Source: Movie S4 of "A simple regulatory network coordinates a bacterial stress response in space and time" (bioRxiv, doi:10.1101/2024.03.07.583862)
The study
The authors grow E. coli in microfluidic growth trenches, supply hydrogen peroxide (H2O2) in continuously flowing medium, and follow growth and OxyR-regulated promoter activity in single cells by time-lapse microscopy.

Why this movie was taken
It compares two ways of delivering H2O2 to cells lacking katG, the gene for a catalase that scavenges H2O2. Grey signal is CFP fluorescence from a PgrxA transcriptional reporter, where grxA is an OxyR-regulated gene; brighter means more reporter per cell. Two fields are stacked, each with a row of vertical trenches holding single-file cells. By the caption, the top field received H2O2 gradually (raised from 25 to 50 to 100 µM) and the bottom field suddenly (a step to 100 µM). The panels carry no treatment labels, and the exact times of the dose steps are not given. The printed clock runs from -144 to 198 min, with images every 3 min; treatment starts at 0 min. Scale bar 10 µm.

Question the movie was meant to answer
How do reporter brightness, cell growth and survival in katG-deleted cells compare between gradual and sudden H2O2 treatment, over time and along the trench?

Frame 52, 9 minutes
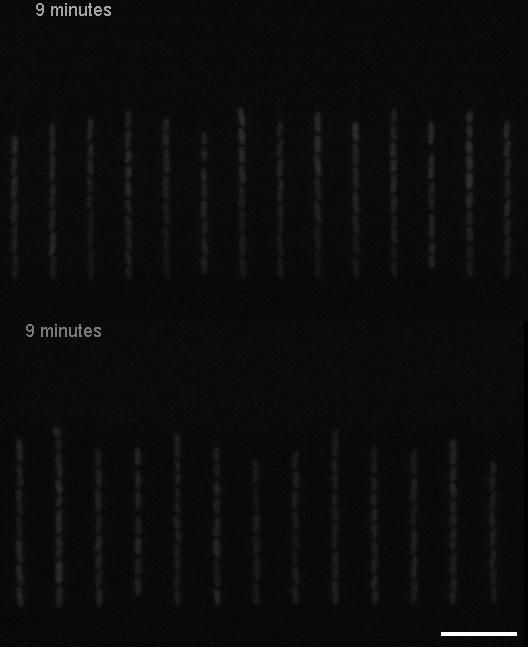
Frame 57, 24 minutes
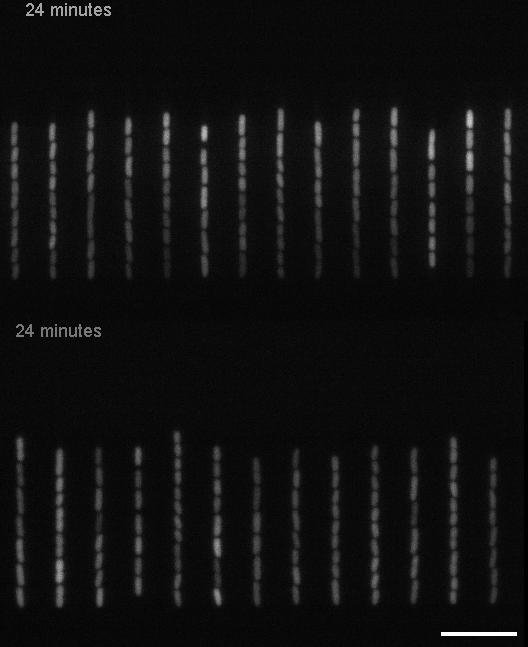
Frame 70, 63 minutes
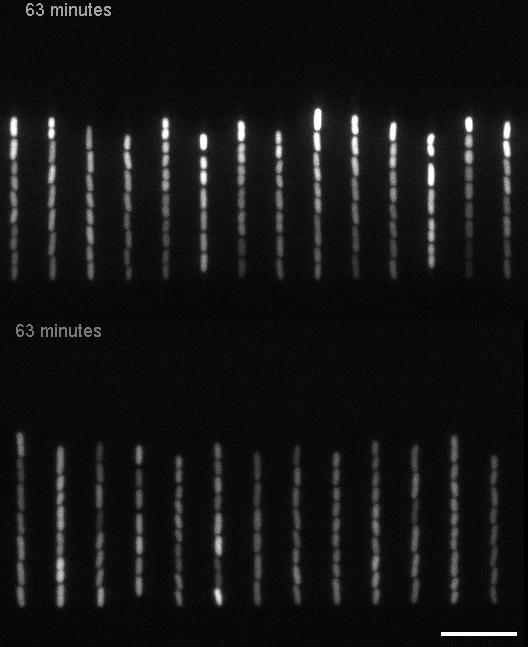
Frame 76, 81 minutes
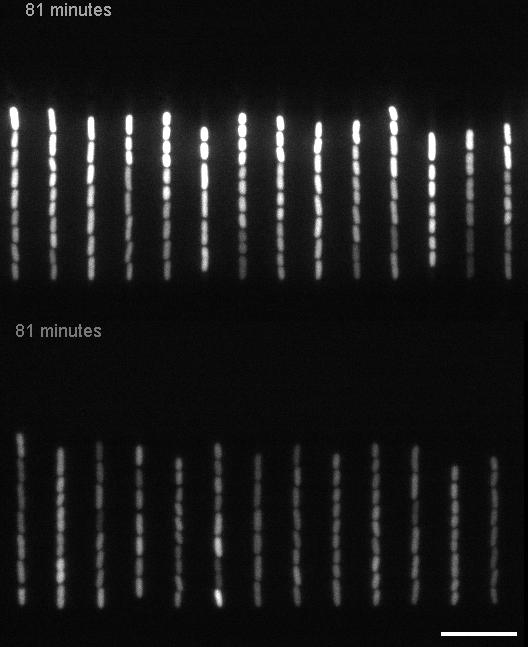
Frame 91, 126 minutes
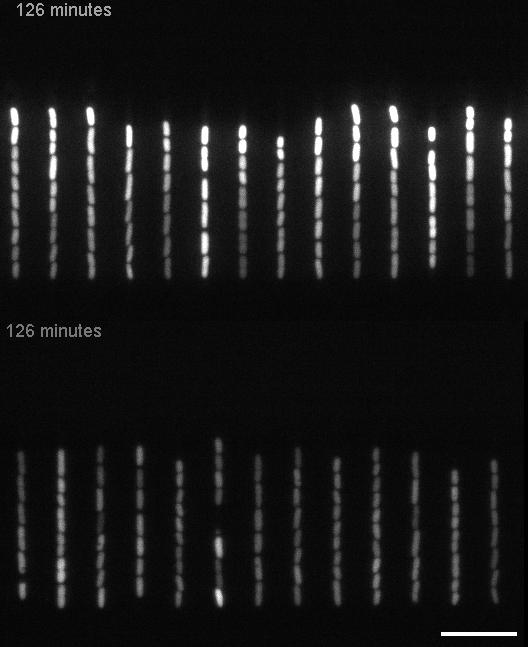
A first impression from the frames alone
PgrxA gradients have opposite signs under gradual and sudden dosing. Seen: upper mouth cells are typically two to three times as bright as closed-end cells from about 24 min, whereas nearly all lower files are somewhat brighter at the closed end. Inference: if outer cells consume peroxide in both fields, reporter output may be non-monotonic in exposure. It would rise with stress while cells can still make protein and fall once damage limits synthesis. Bright CFP would then report stress combined with remaining capacity, not stress alone. Less nutrient-limited or less damaged deep cells are alternatives.

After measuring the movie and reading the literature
Sudden peroxide reverses the stress-reporter gradient along trenches
In one movie of bacteria lacking a catalase, a sudden dose of hydrogen peroxide stopped growth and left the cells nearest the peroxide about 20% dimmer in a stress reporter than the most sheltered cells (in 11 of 13 trenches at 60 min), the reverse of the two- to threefold mouth-bright pattern in all 14 gradually treated trenches; the cause is untested.

The tests that would settle the mechanism (an OxyR-independent reporter by depth, a peroxide sensor, flat-field correction) cannot be run on these files. What follows separates the seen pattern from its untested cause.

In wild-type trenches, cells at the mouth consume peroxide and shelter those behind, so an OxyR reporter is brightest at the mouth. In this movie katG-deleted cells keep that pattern under gradual dosing and reverse it under sudden dosing. The upper mouth/closed ratio rises from 1.02 at 0 min to 2.6 at 24 and 3.1 at about 54 min, in 14/14 trenches. The lower falls from 1.05 to 0.83 and then 0.75-0.8, with inner above outer in 11/13 trenches at 60 min; normalised to its own baseline it is 0.75 (CI 0.66-0.83). It is modest and noisy cell by cell (mean rho +0.36; trench 12 is strongly opposite). No second movie of this condition exists.

Lower cells stop moving by about 6 min, make reporter until about 42 min and then hold it. The gradient therefore forms during synthesis, not through dilution, leakage or bleaching. Synthesis is nearly flat with depth, a little lower at the mouth. Upper mouth cells, presumably still at 25 uM, make reporter about twice as fast, and upper closed-end cells more slowly than any lower cell. Ordered by inferred exposure, output rises then falls, as the reader proposed. Wild-type PgrxA also starts later at 100 than at 25 uM (Fig S2), and bulk work shows peroxide blocking synthesis of OxyR-regulon proteins despite high mRNA.

Several results count against a firm claim. Other reporters, and wild-type PgrxA itself, are already deep-bright without peroxide by 20-40%; nearly uniform peroxide plus this bias gives the same picture. Wild-type PtrxC and PhemH at 100 uM show no loss at the mouth. Comparing levels across fields rests on equal display scaling, which Fig 5E, with a brighter sudden panel, questions. I put capacity loss at 45% and saturation plus bias at 35%.

The preprint does not discuss the reversal, though a still in Fig 5E shows it by eye. The published paper says suddenly dosed cells cannot induce the response; here they rise about eight- to elevenfold and then stop. The reversal was not found in the passages and searches I made, but its likely mechanism is known: a new case of a known kind.

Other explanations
1. Flat, saturated OxyR drive plus an ordinary deep-bright bias (about 35%). Without KatG the peroxide gradient may be nearly flat, and a positional bias (physiology, plasmid copy number, or illumination, which scales mainly the induced signal) shows through. FOR: untreated reporters elsewhere are deep-bright by a similar or larger size: outer/inner PtrxC 0.79-0.84, PhemH 0.81-0.83, PfhuF 0.69-0.76, PgrxA-CFP mouth/closed 0.55-0.83 in S5/S6; the upper field itself starts at 0.68 and drifts to 1.0 by 0 min. AGAINST: Prna1 is 0.93-0.96; the lower baseline is flat or slightly mouth-bright, but so dim that this test is weak. This rival needs no loss of capacity.

2. Longer residual growth or better energy state in deep cells (about 10%). AGAINST: any residual movement was at the mouth, not deep; nutrient limitation should lower, not raise, deep output (inference). Energy state is untested.

3. Slower promoter response, over-oxidised OxyR, or oxidative damage to CFP at the mouth (about 7%): untested, and it predicts the same picture as capacity loss.

4. Lysis, leakage, bleaching, defocus, halo or saturation (about 3%): post-plateau signal nearly constant, width constant, highest lower-field cell median 151 of 255 at 60 min. Some cells vanish later in one trench, after the gradient formed.

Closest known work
Nearest: PMC7617757 (opened in part, published version of the source): same experiment; reports arrest and failed induction after sudden dosing. Left as new: the spatial sign reversal and that induction does occur but stops early.

PMC6698664 (opened in part, NAR 2019): bulk wild type at mM doses; OxyR-regulon mRNA up at all doses but protein synthesis, including GrxA-GFP, inhibited at high dose and relieved by pre-adaptation. The proposed mechanism; differs in no spatial axis, no katG deletion, far higher dose.

PMC10935545 (opened in part, Cell Rep 2023): same device and reporter, wild type; mouth-bright gradient from scavenging, gradient disrupted by delta-oxyR cells, gradual dosing protective; infers local peroxide from PgrxA by calibration. No inversion in the passages read.

PMC9827559 (opened in part, EMBO Rep): katG-deleted cells lose all growth at 100 uM; PgrxA shown for wild type.

PMC9749903 (opened in part): paraquat cuts GFP output. PMC4474833 (abstract only): translation slowdown under oxidative stress.

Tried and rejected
Dilution (arrest by about 6 min); selective loss or bleaching at the mouth; focus and halo; fixed shading as measured on this field's weak baseline (normalised ratio 0.75), which does not fully exclude shading of the induced signal. S6 PgrxA-YFP also looks deep-bright at 24-36 min (0.89, 0.77) but has over 5,000 saturated pixels, so it is not used as a repeat. An early mouth lead in the lower field was sought and not found (6/13 trenches at 6 min). Positive control: the same measure recovers mouth-bright gradients in the upper field and wild type.

